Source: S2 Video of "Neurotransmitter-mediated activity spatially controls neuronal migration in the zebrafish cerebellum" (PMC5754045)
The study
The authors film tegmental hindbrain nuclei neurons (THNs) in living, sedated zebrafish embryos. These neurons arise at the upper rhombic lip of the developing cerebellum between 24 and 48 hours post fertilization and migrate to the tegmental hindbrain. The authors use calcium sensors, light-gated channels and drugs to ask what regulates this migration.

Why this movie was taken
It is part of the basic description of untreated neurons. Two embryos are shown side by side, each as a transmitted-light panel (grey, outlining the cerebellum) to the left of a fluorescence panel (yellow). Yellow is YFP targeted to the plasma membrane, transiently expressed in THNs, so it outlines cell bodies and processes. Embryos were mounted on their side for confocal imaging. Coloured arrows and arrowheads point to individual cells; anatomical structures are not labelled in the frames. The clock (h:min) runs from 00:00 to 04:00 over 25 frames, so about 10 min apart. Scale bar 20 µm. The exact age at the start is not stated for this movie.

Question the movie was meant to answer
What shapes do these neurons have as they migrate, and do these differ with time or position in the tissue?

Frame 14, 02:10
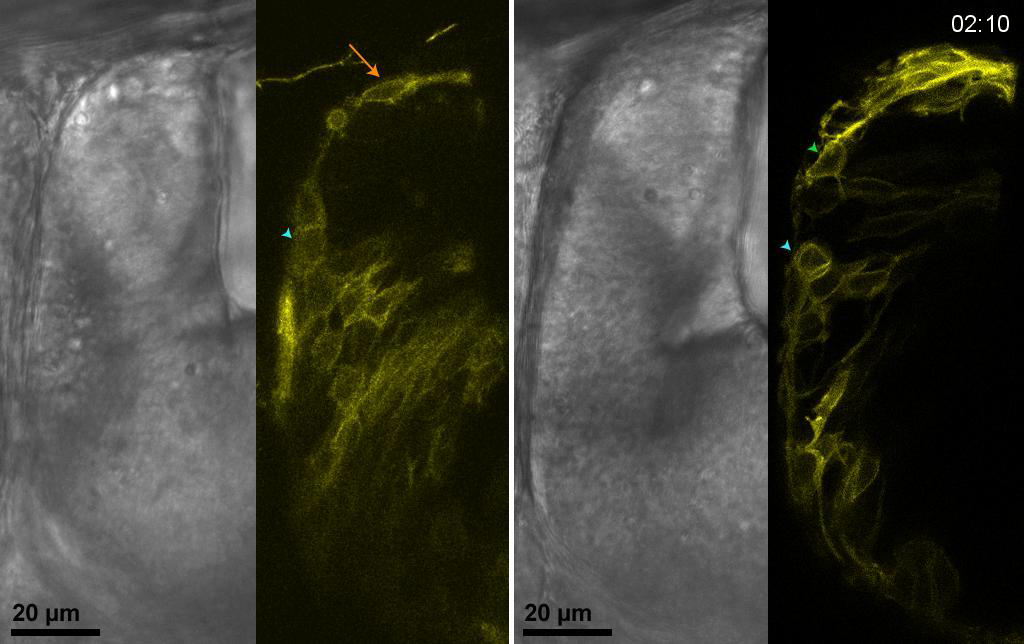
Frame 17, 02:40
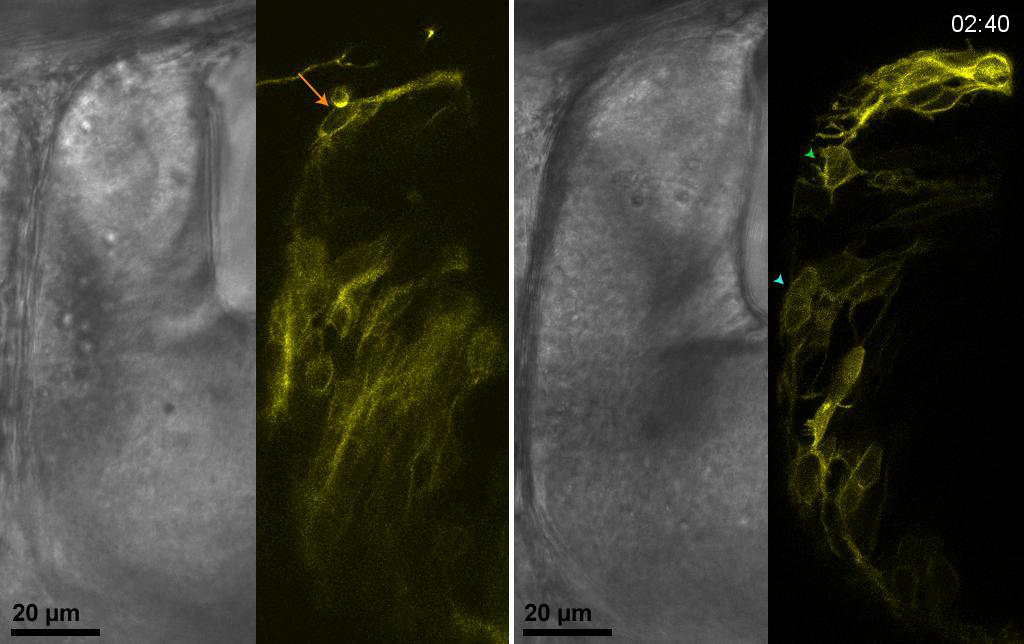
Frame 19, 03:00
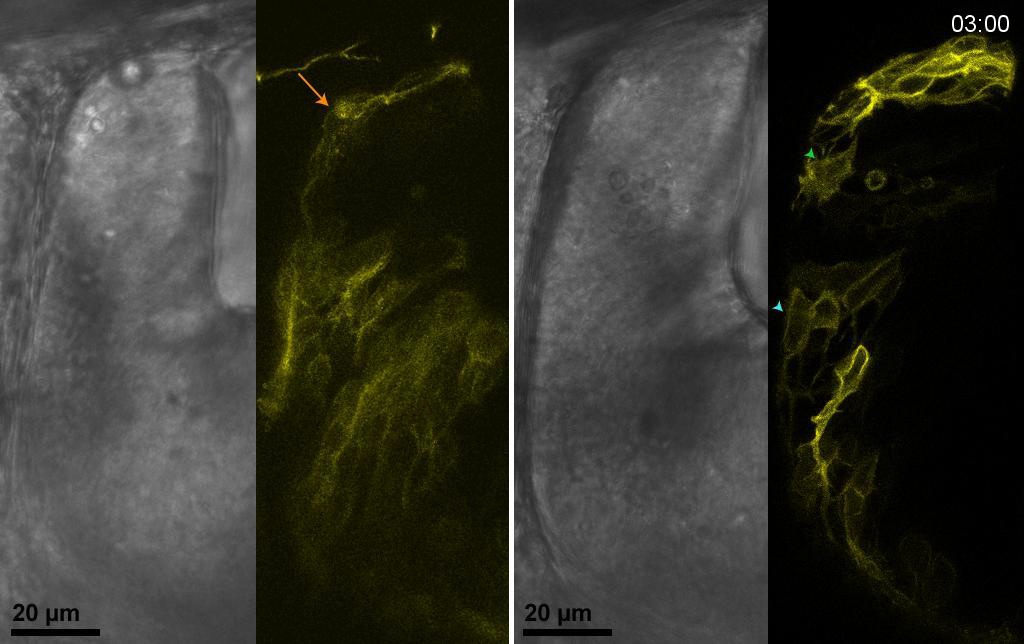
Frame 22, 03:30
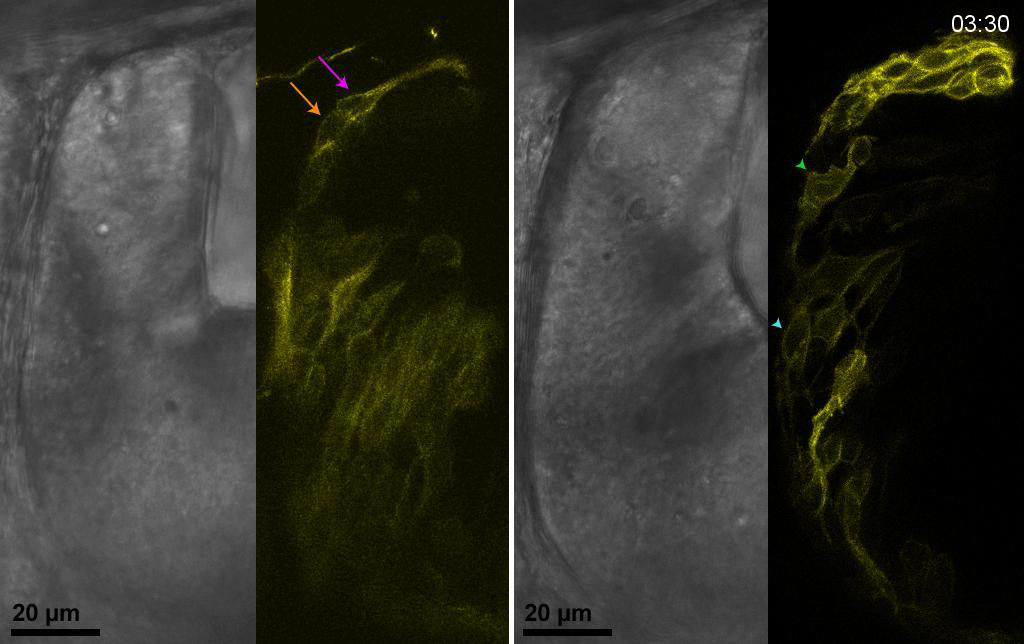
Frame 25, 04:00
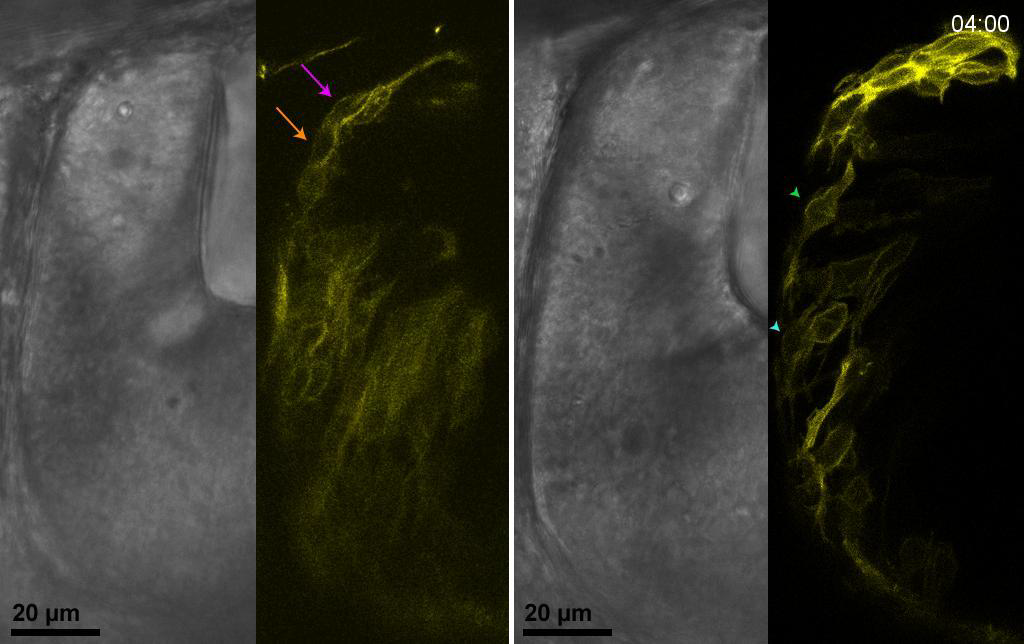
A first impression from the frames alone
A neuron stalls at the bend, samples with several projections, rounds up, spreads again, then leaves as a bipolar cell. Seen: the soma makes almost no net progress for about an hour. It is ragged at 02:20, angular at 02:40, compact at 02:50 and spread with short ventral projections at 03:00-03:10. It then takes a single axis and moves on by 03:30-04:00. Inference: the bend may be a place where polarity is dismantled and rebuilt rather than a curve the neuron simply follows. The brief rounding inside the stall could be a reset between two rounds of probing.

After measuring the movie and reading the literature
Pausing, many-armed neuron at the migration turn
One young zebrafish hindbrain neuron lingers for about an hour where its route turns, puts out several short arms, then becomes spindle-shaped and moves on, which is the "intermediate stage" the authors already describe using this very cell.

What is untested comes first. No movie here has centrosome, actin or calcium markers through the turn, or 3D sampling every minute or two, so whether polarity is dismantled, or whether the arms sample cues, cannot be tested. The full sequence was followed in one cell only.

Tegmental hindbrain neurons leave the upper rhombic lip, cross the cerebellar primordium to the midbrain-hindbrain boundary, then turn ventrally. At that turn the marked neuron does linger. Its cell body stays within about 4 µm of its start for 70 min, then covers about 6.6 µm in 30 min. Thresholds and smoothing do not change this; drift correction shortens the slow interval. Meanwhile it carries several ventral projections (frames 14-16), becomes broad and spiky (19-21), and from frame 22 has one ventral leading process and a trailing process.

The rounding is not established. Frames 18 and 19 have nearly the same outline, and extensions persist. The change is internal, from bright rim to filled face: rim/centre brightness falls from 2.35 to 1.25. The neighbouring marked cell flips the same way in frames 11-15. Two of two cells measured therefore show a look expected when the section through a cell changes. Against a shared focus jump, the whole field has no unique dip there and the cells flip at different times.

Evidence against a general stop at the bend is substantial. Published control tracks are on average fastest dorsally, and this cell's roughly 3 µm/h is within their spread. The cyan-marked neighbour, already past the bend, advanced at least 5.2 µm in every 70-min window by its hand-placed arrowhead. In S4, two of two dotted control cells read stay near the dorsal bend for 90-130 min, but neither is seen leaving and shape cannot be followed. S7 is suggestive only and S3 unsuitable.

The source paper already reports the confirmed part. Its text describes a brief, highly protrusive phase on reaching the dorsal boundary, often skipped by more ventral arrivals. Fig 1C follows this same cell, and Fig 1D shows it, in the frame 19 shape, as "intermediate". S5 Fig labels such cells in controls. The Fig 7 legend says cells must orient ventrally there and that a slowdown is imposed. A polarized, multipolar, then polarized sequence is also established in cortical neurons.

Conclusion: a correct sighting of a stage the authors describe, picture with this cell and model. Only the rounding is additional; it is one frame of one cell and more likely a sectioning effect. Interest is low.

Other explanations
1. True rounding reset between two rounds of probing. For: compact frame 18 between ragged frames. Against: outline barely differs from frame 19, extensions remain, one 10-min sample, neighbour shows the same ring/filled flip. About 8%.
2. Apparent rounding from a changed optical section. For: rim/centre flips in 2 of 2 cells measured. Against: whole-field correlation has no unique dip at frame 18 (0.884) or 19 (0.866), and the two cells flip at different times, so a shared focus jump is not shown; each cell moving in depth would still fit. Whether frames are single sections is not stated for this movie. About 60%. The remainder is ordinary protrusion turnover undersampled at 10 min.
3. Pause produced by drift or alignment. For: registration shortens it, and figures/videos were realigned by the authors. Against: a slow interval remains. About 10%.
4. Projections belong to neighbours. For: dorsal filaments from the bright stream touch the cell in frames 14-18. Against: ventral projections in frames 15-16 and 19-21 are continuous with this cell and away from the stream. About 10% for the main claim; likely for some dorsal filaments.
5. Crowding by the cell ahead or the round body beside it. Untested. About 10%.

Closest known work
PMC5754045 (opened; source, nearest): same cell, same stage, same idea of slowing while reorienting. Left as new: only the one-frame rounding, which the pixels do not establish.
PMC6132429 (opened; follow-up): two phases with neurotransmitter speed control; no account of the turn's shapes in the passages read.
PMC4231986 (opened; review): cortical neurons go bipolar, multipolar with erratic movement, then bipolar with centrosome reorientation; same general kind, other tissue.
PMC2766073 (opened; zebrafish cerebellar granule cells): Cadherin-2 keeps polarity and centrosome oriented; isolated cells pause for hours until they meet a chain; different cell type, not a turn.
PMC7367352 (search abstract only): pontine neurons turn ventrally under chemokine control; shape at the turn not checked.

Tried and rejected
Drift as sole cause of the pause: shortens but does not remove it. Colour-mask tracking of the green arrowhead: merged with tissue signal, unusable. Whole-field correlation to prove a focus jump at frame 18: came out negative. Centre intensity alone: too noisy; replaced by rim/centre ratio. Arrowhead track of the cyan cell is a coarse, author-placed proxy. S3 shows seconds of one calcium event and S7 control has cytoplasmic label, so neither shows protrusions over the turn.

